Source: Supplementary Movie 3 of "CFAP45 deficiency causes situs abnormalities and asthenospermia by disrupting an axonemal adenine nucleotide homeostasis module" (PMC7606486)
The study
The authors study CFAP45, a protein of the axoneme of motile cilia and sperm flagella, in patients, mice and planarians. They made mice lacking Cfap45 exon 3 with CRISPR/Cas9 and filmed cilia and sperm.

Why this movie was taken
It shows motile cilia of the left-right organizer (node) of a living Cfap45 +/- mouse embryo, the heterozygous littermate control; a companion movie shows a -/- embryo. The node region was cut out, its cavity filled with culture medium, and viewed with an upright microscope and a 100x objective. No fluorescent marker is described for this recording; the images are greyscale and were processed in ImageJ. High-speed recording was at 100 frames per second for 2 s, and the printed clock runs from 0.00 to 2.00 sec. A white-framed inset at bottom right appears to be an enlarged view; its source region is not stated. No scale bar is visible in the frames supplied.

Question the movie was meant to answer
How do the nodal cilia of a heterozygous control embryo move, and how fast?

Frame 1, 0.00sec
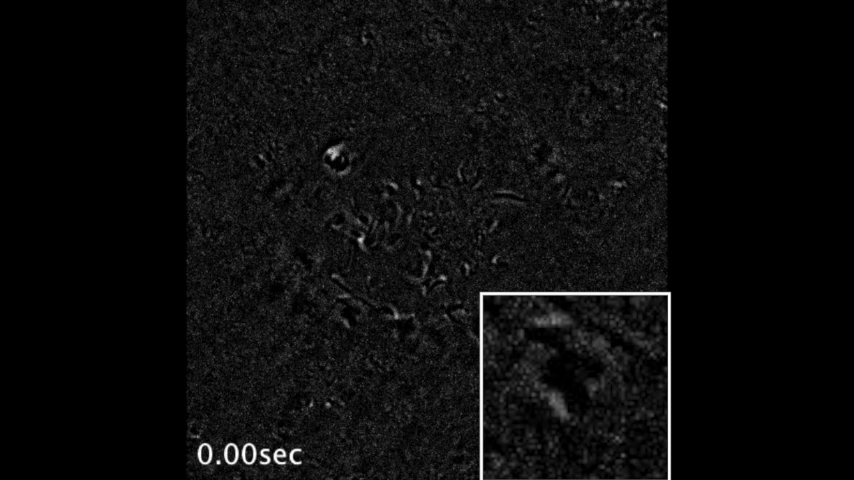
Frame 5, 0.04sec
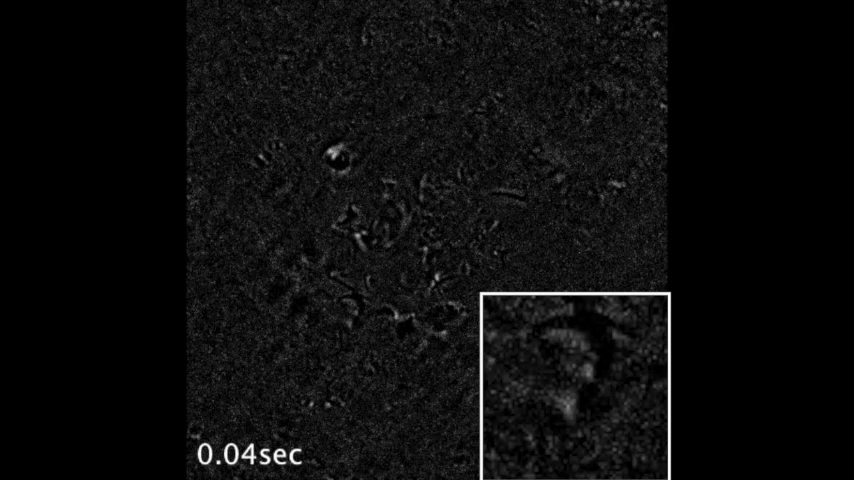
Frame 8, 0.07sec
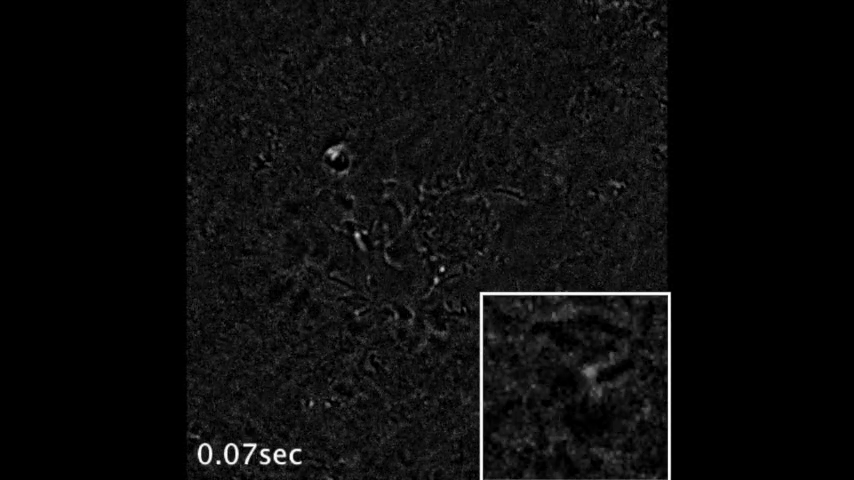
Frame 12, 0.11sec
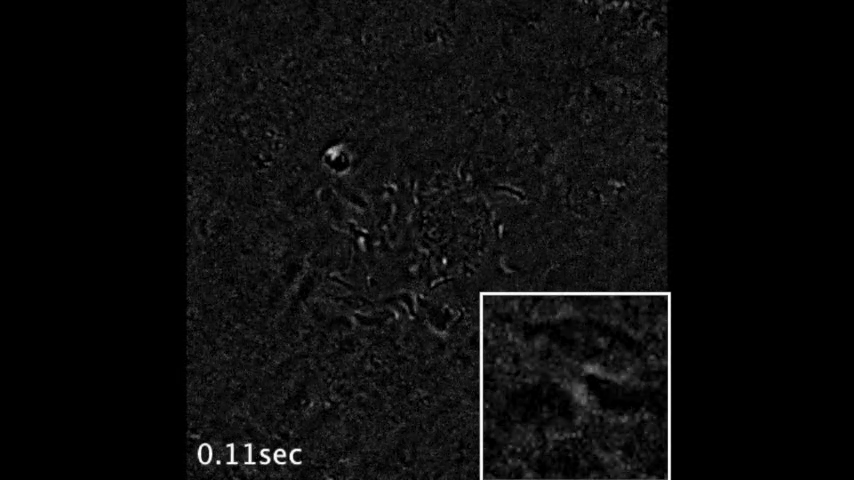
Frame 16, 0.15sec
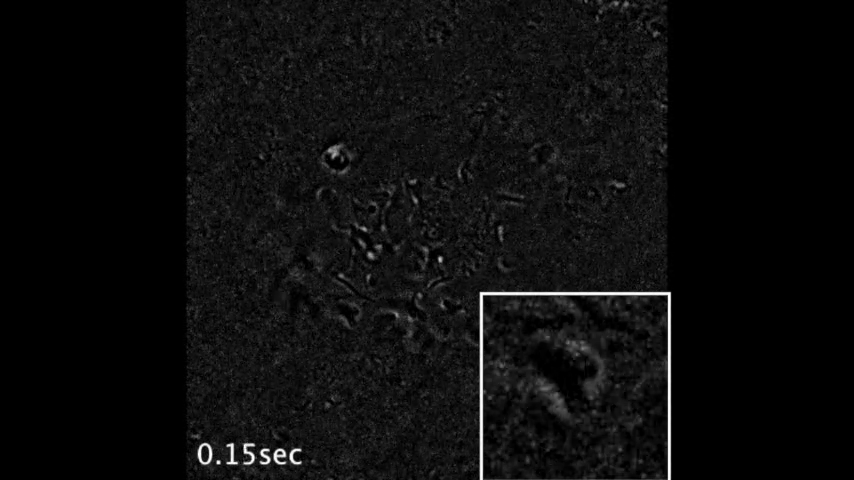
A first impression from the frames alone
Two adjacent nodal cilia keep nearly the same rate for 1.8 s, while their relative angle swings within each cycle. Seen: two bands recur together with matching poses (frames 46, 92, 109, 126, 172, 187, 201). They are roughly parallel in some frames (201), while only a knob and an oppositely directed band are visible in others (near 194). Measured earlier: about 6.5 and 6.4 turns per second, staying within about a third of a turn, while another pit cilium runs near 4.6. Inference: this could be local hydrodynamic coupling, with the angle changing within the cycle because each cone has its own tilt. Chance similarity of intrinsic rates, or a false band from image processing, could also explain it.

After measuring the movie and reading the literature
Two neighbouring node cilia: similar speed, coupling unproven
Two cilia side by side in one mouse embryo's node do whirl at nearly the same speed for two seconds, but two cilia far apart in the same movie keep closer step, so the movie neither shows nor rules out that the neighbours are coupled.

Whether these neighbours are coupled cannot be tested properly here: there is one adjacent pair, one embryo and about thirteen turns. What follows separates what is seen from that open cause.

Seen: mouse node cilia whirl as cones. The inset is a threefold enlargement of a patch of the main field. It holds two separate cilia, not one cilium and a ghost: each has its own lower end, shape and rate, and both turn clockwise. The upper turns at 6.58 and the lower at 6.39 per second. Their relative phase stays within 0.32-0.46 turn, depending on how it is filtered. Their relative angle swings within each turn, and each cilium's own uneven sweep, learned on the other half of the movie, predicts that swing (r = 0.84 and 0.88). Differently tilted cones would do this without interaction, though tilt is inferred.

Does staying together mean coupling? Two uncoupled cilia with this mismatch would drift about a third of a turn. Shuffling the measured turn durations gives the same range (median 0.39, P = 0.43). A cilium about 120 pixels away keeps closer step with the lower one (0.17-0.26 turn) at all three filter widths, and gap strips argue against a leak from the inset. One refuting condition named by the first reader, an equally close distant pair, is thus met once.

Against my reading: among 136 pairs from 17 sites, the adjacent pair is the second or third tightest. Had it been chosen blindly, that would favour coupling; it was chosen because it looked alike, and 5-9 of the 136 pairs share rates within 0.2 per second. The lag also reverses instead of drifting steadily, which noise could do. Correlated speed fluctuations, which I first counted as evidence, are no use: they depend on the filter and are common in unrelated pairs.

With twelve turns, coupling would be detected at most 27% of the time; sixty turns, about ten seconds, would suffice for moderate coupling only. The knockout movie has only about four turns per cilium.

The source paper gives mean rates and plots single-cilium rates (Fig. 4h). I found nothing there on pairs. PMC6124027, which I opened, says Takamatsu and colleagues (2013) found a quarter-turn lag between two node cilia, agreeing with experiment; I could not open the 2013 paper itself.

Verdict: a real, ordinary observation. Coupling is undecided here, and its positive form is already in print.

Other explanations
1. Weak hydrodynamic coupling, with or without slips (about 32%). For: close bases, the pair's rank of 2-3 of 136, reversals of lag, literature precedent. Against: range no tighter than the uncoupled surrogate; a distant pair is tighter. Not excluded: over 12 turns, power is 9-27% for coupling of 0.01-0.2 turn per beat; 60 turns gives 65-99% at 0.05-0.1, but still little at 0.01-0.02.
2. False band from background subtraction or optical halo (about 2%). Against: independent lower end, rate, turn durations and shape.
3. One cell with two cilia or a shared mechanical base (about 1%). Cell outlines are not visible; untestable.
4. The within-cycle angle swing as a sign of coupling: not needed, as each cilium's own waveform predicts it; an effect locked to a near-constant lag could still be absorbed in that waveform.

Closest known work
Nearest opened: PMC6124027 (passages), a node flow model. It states that Takamatsu et al. 2013 modelled two rotating node cilia and found a phase lag converging to pi/2, agreeing with experimental data. Same: clockwise tilted node cilia, pairwise phase. Differs: it does not analyse a near-equal pair; here the lag wanders.
Original: Takamatsu, Shinohara, Ishikawa & Hamada 2013, PRL 110:248107, 'Hydrodynamic phase locking in mouse node cilia'. NOT opened (not found in the search).
PMC4113993 (passages): two Volvox flagella drift, slip or lock with spacing. Same question; different organism, distance varied.
PMC10556628 (passages): theory of coupled cilia on tilted trajectories.
PMC6097603: search abstract only; coupled model rotors.
PMC3866868 (word search): node review, no match.
Left as new: only one unresolved pair in a Cfap45 +/- embryo.

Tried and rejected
Ghost band: rejected. Inset leakage as the source of D: argued against by gap strips. Peak-picking missed or merged turns; replaced by angle tracking. Near-versus-far comparison in a check: unusable, since many near 'pairs' look like fragments of one cilium; replaced by 17 hand-separated sites, 136 pairs, still with one pair under 40 px. Rate-fluctuation correlations, cited in my first draft as evidence against coupling: dropped, because they depend on the filter and are common among unrelated pairs. Coupling test: underpowered, so its null is not evidence against coupling. A check failed on memory; rerun as a check.

